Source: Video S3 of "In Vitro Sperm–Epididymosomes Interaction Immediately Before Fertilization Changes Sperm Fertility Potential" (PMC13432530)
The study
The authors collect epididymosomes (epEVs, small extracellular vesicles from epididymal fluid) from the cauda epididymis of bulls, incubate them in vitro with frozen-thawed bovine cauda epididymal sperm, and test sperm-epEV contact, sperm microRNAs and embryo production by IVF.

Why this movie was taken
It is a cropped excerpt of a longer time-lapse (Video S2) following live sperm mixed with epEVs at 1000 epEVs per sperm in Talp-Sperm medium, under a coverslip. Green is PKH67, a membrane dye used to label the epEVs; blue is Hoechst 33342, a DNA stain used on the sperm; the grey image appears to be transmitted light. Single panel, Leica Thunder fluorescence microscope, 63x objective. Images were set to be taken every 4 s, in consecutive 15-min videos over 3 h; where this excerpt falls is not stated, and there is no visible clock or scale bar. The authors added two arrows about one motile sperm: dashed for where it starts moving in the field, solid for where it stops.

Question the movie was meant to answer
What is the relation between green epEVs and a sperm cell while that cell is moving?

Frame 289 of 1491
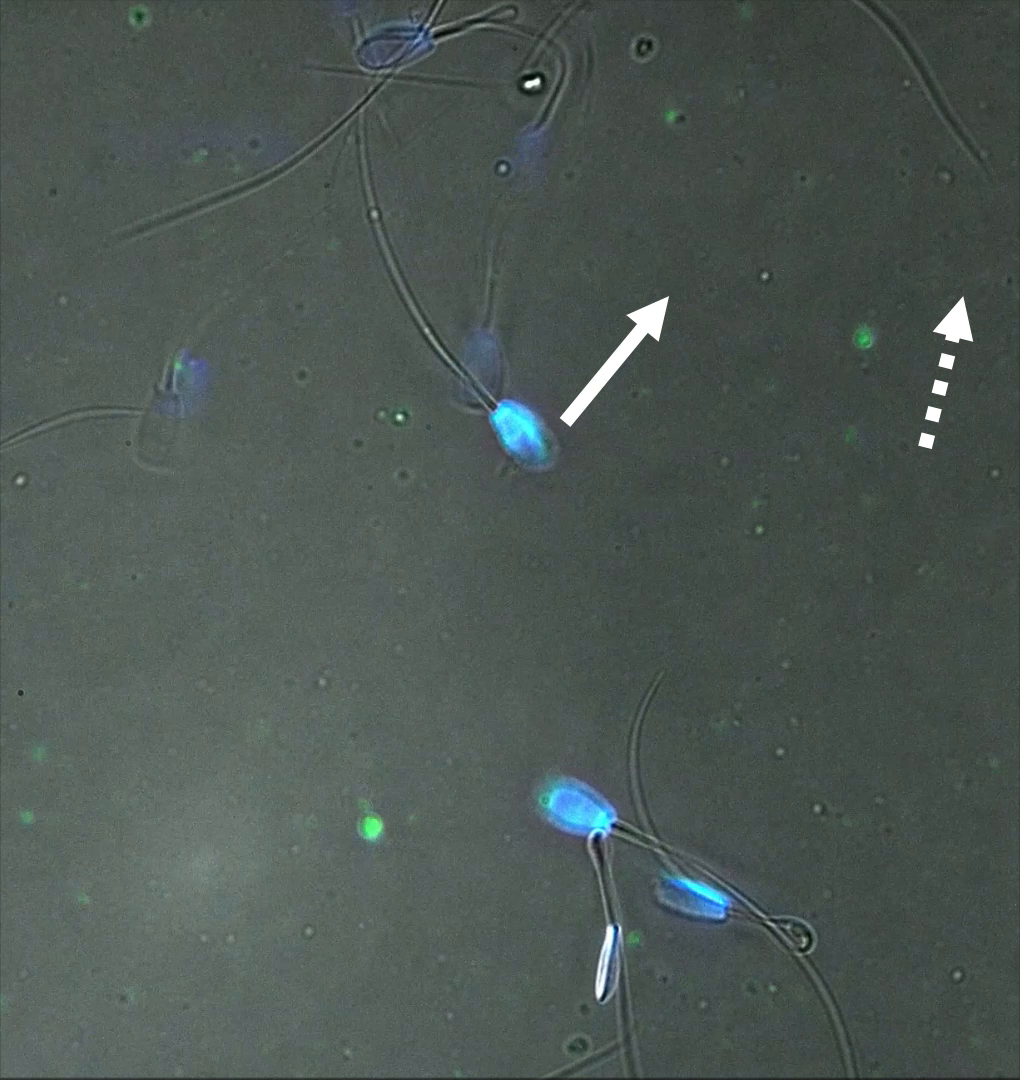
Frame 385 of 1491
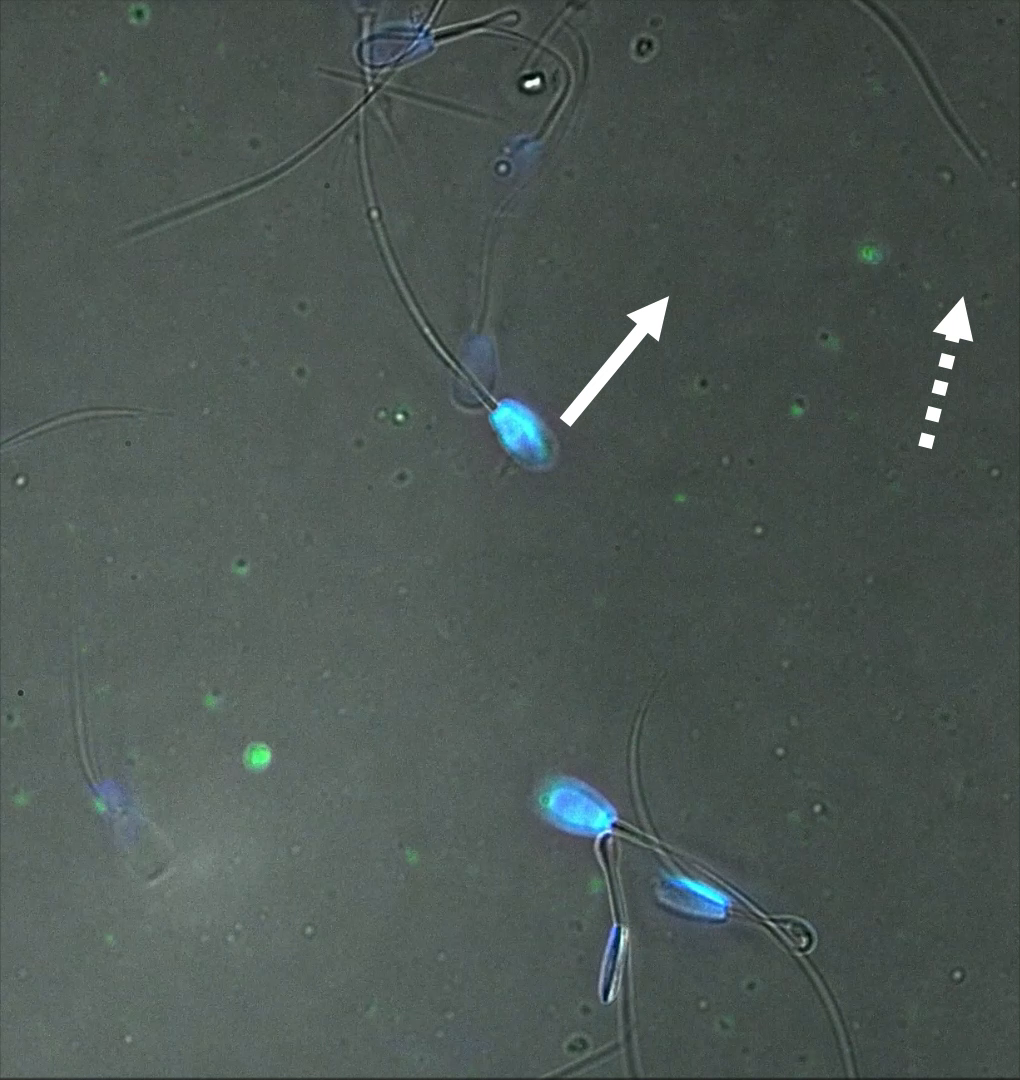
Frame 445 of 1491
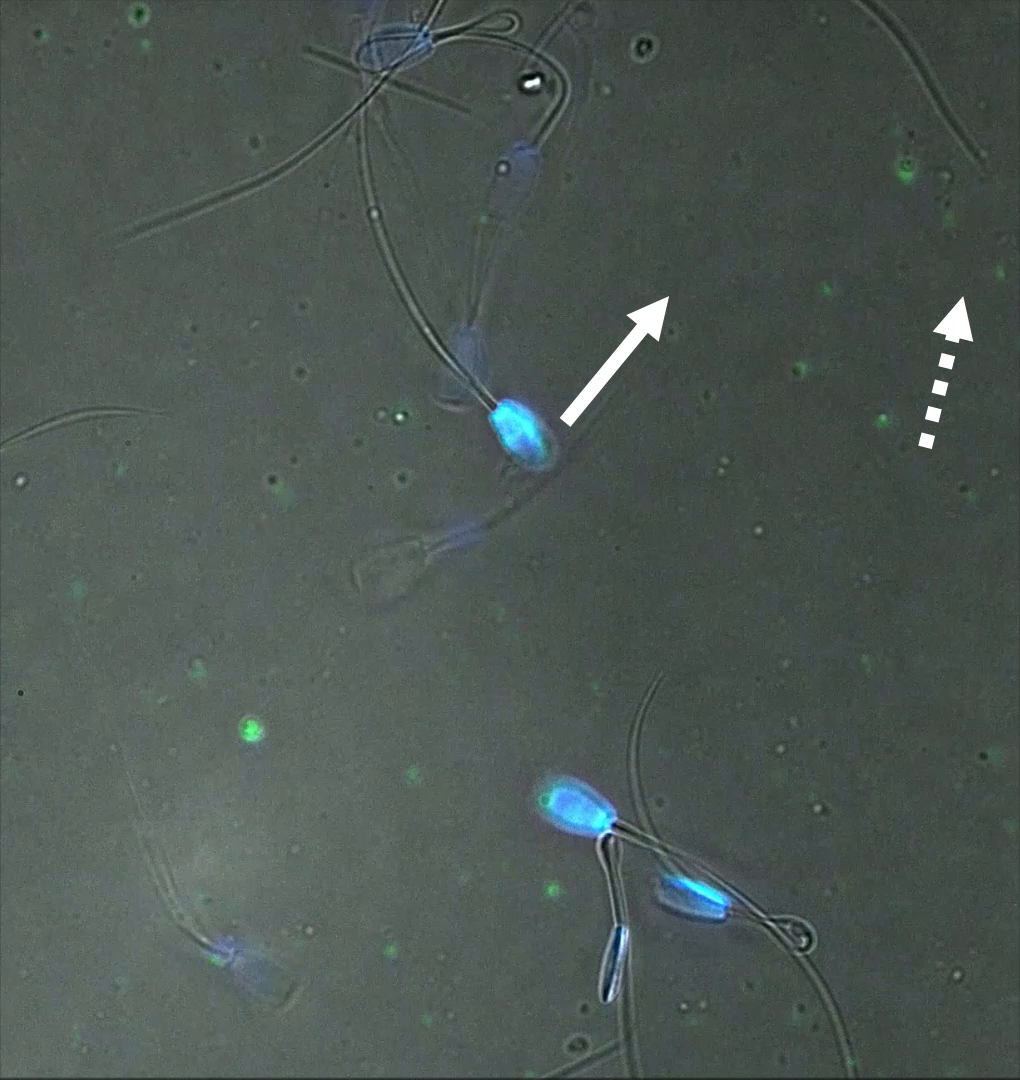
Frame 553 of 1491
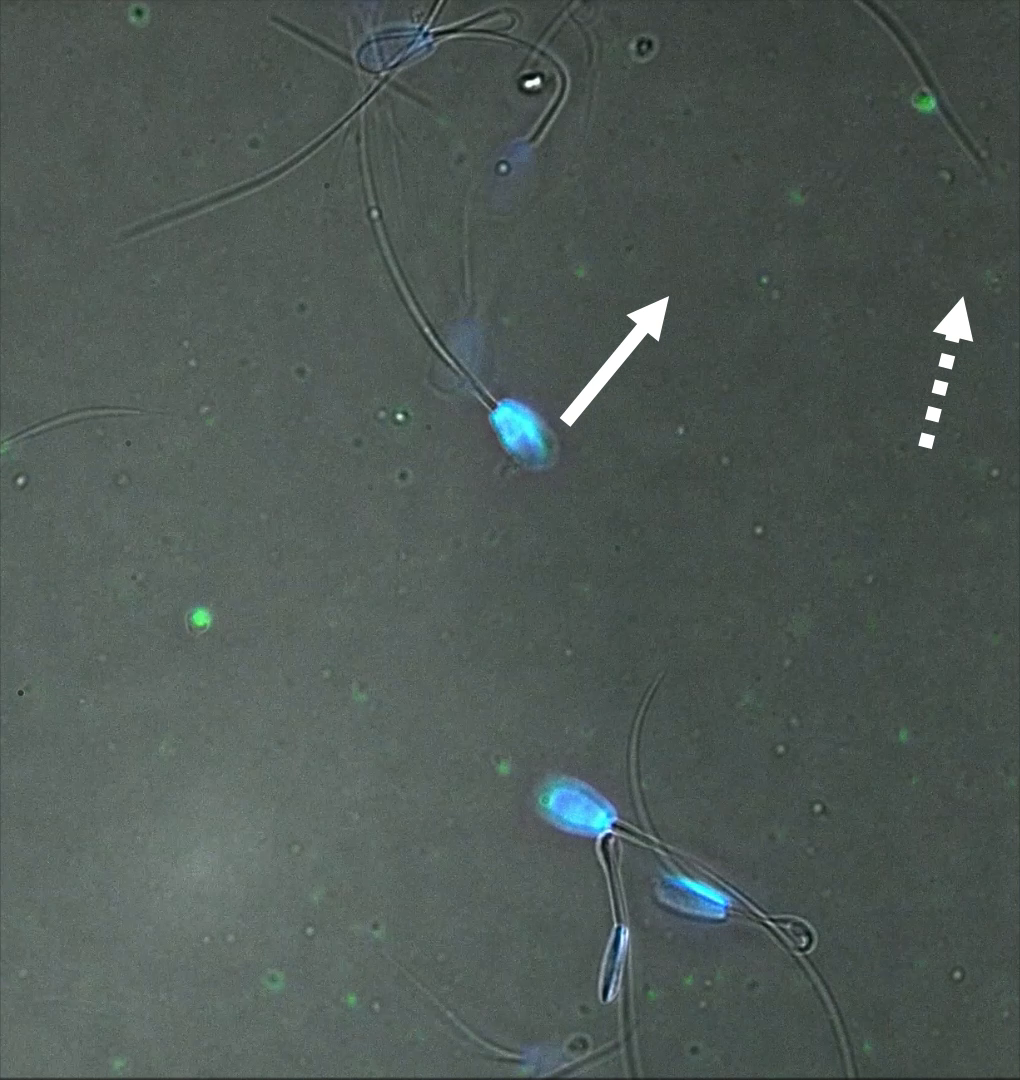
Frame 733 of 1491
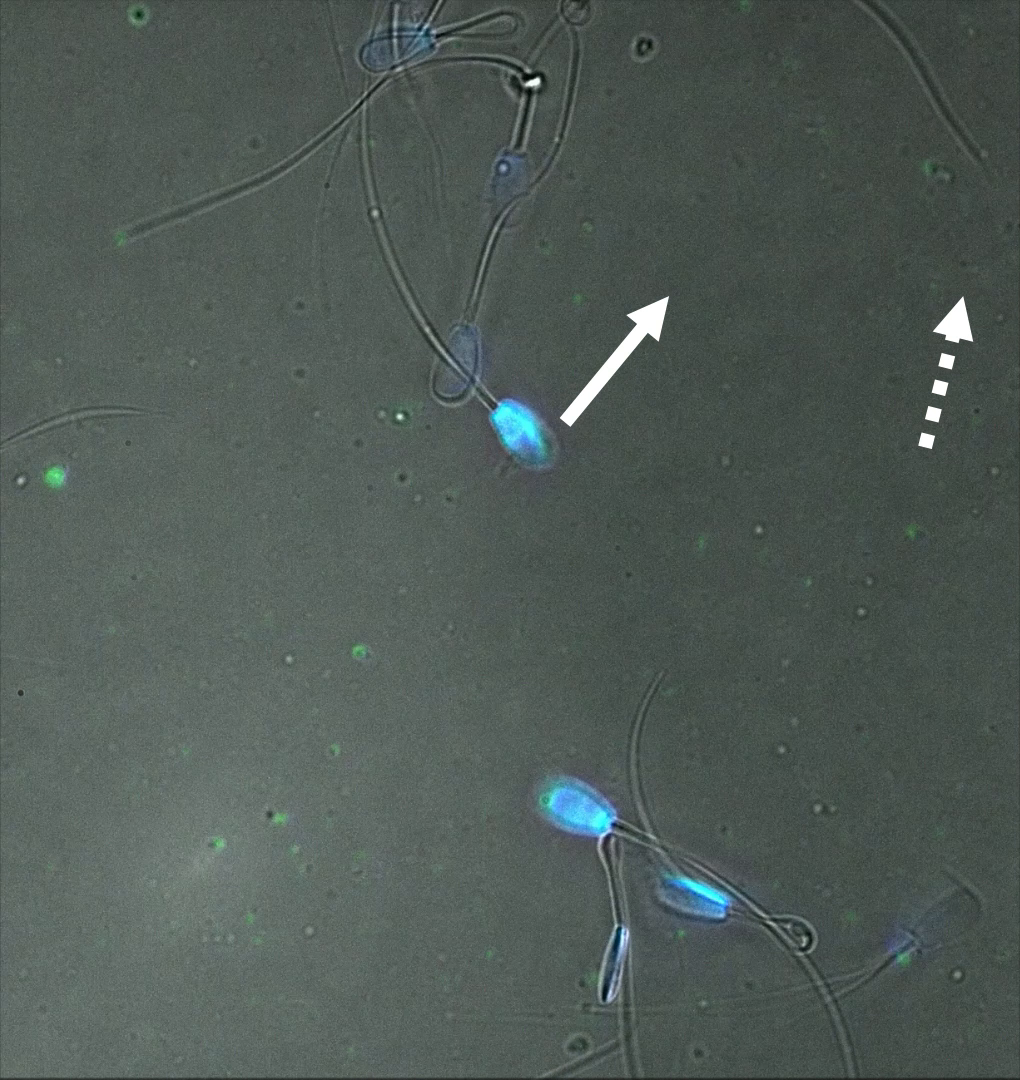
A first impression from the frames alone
One PKH67-labelled body stays docked at a single neck site through about one full swimming loop. Frames: the spot is on the cell's right flank almost throughout, from entry, across held tails, through another sperm's close pass, to the stop. It is resolved beside the neck from about frame 865, while free particles drift independently. Knowledge: dye-labelled bovine epididymosomes have been reported to load the acrosome and midpiece (PMC3681974). Inference: a hold that survives thrust and drag at one compact neck site, without visible spread into the head or tail, looks like a persistently docked body rather than rapid lipid mixing. A droplet remnant or dye aggregate remains possible, and docking itself was not seen.

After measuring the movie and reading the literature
Green body rides on one sperm's neck
In one slow-moving bull sperm (1 of 1 tracked), a green-stained body stays on the same side of the neck for about seven minutes; the authors already show this very sperm as their example of contact lasting through movement, and what the body is and how it holds were not tested.

What could not be tested comes first. There is no dye-only movie, no droplet marker, no second vesicle label, and the body is never seen arriving. Everything below concerns one sperm in one recording; the two other movies opened show that same cell.

The sperm enters at upper right, turns through most of a circle and ends beside the solid arrow. The file repeats images and holds only 114 distinct ones; the followed stretch lasts about seven minutes at the stated interval.

Seen: a green peak lies to the right of the direction of travel in 60 of 64 usable images up to frame 960, against 19 of 54 when the same test is applied off the cell. When the cell is slow, the spot is plainly at the right rear corner of the head. The record is weak at entry, at frames 420-620 and at 967-1030, where green almost vanishes while a refractile dot stays; against the strict background test it passes 82 of 107 images. That it is one body throughout is therefore inferred.

The body does not visibly spread. In the last two minutes its summed green is steady while the peak falls, as defocus would give. Head and tail stay near the level of the spot's own halo, but creep to 4-5 grey levels at the end, so weak transfer is not excluded.

'Surviving thrust and drag' is overstated. Net speed is about 2 um/s early and 0.24 um/s late, and at the end the sperm and a free particle shift by nearly the same amount, though their single steps do not correlate.

'Docked vesicle' is untested. The body resembles free green particles nearby: 26% of 420 free detections carry at least as much green, and it is not wider than they are. The vesicle pool peaks near 114 nm with a minority of larger ones. A cluster, large vesicle or dye aggregate would all fit. PKH-type dyes form such aggregates (PMC12087298), while low dye-only controls in flow cytometry favour vesicle material on average. Stained residual cytoplasm remains possible, since both rear corners carry small refractile dots.

The authors made this clip to show this sperm and state that contact persists in motile sperm. Figure 3A shows neck bumps with a diffusely green tail. Mouse work shows tethering followed by spread (PMC6474069). What is left as new is a measured side, particle comparison and drift in one cell: a caution about the clip, not a discovery.

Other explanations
1) One or few true epididymosomes, including a large one, held at the neck: about 18%. For: flow-cytometry dye-only controls are 2-4% positive against about 42% with vesicles (3 h, 1000 per sperm; Fig 2A). Against: brightness and transmitted-light dot. Bulk data cannot identify this one body.

2) Retained cytoplasm, droplet remnant or membrane fold that took up dye: about 17%. For: both rear head corners show refractile dots at frames 982-1030, so some of the structure belongs to the cell. Against: only the right corner is green (left 7-11 grey levels, spot 41-121); free particles look alike. Untested by a marker.

3) Channel lag, Hoechst bleed or display: about 2%. The lag is real and shifts colours while the cell moves, but the spot remains when it is slow and on one corner.

4) Different particles in succession: about 3%, not excluded across dim stretches, especially before frame 286 and at 967-1030.

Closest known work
Nearest: PMC13432530 (source, opened), which presents the same cell and the same claim of contact kept through movement. Left as new: only the count of images on one side, the comparison with free particles, and the late drift, in 1 cell.
PMC6474069 (opened): mouse epididymosomes tether at the post-acrosomal domain; PKH26 imaged live at 4-5 min intervals spreads from there. Differs: species, site, spread.
PMC3681974 (opened): bovine epididymosomes transfer DilC12 to acrosome and midpiece; regional label, no single particle followed on a moving cell in the passages read.
PMC13420828 (opened): same group, PKH67 epididymosomes in freezing extender; acrosome and midpiece; no live tracking in the passages read.
PMC11466262 (opened): human seminal vesicles label mainly the flagellum; cites older neck binding at acid pH.
PMC12087298 (opened): PKH26 forms particles indistinguishable from labelled vesicles.
PMC7293335: seen as a search result only.

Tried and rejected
Exact matching of S3 to S2 images failed; template matching gave the scale. Neck survey of settled sperm rejected: cyan Hoechst heads contaminate it (1.6-144 grey levels). Survey of other moving sperm in S2: blur prevents a count. Late rise of green in head and tail (6.7 and 5.6) shrank to 4.6 and 3.8 after moving the background away from the arrow, not to zero. Step correlation of cell and particle null. Size comparison did not show the body to be unusually large: it is narrower than most free detections. Positions were hand-placed and partly interpolated, so path lengths are approximate.

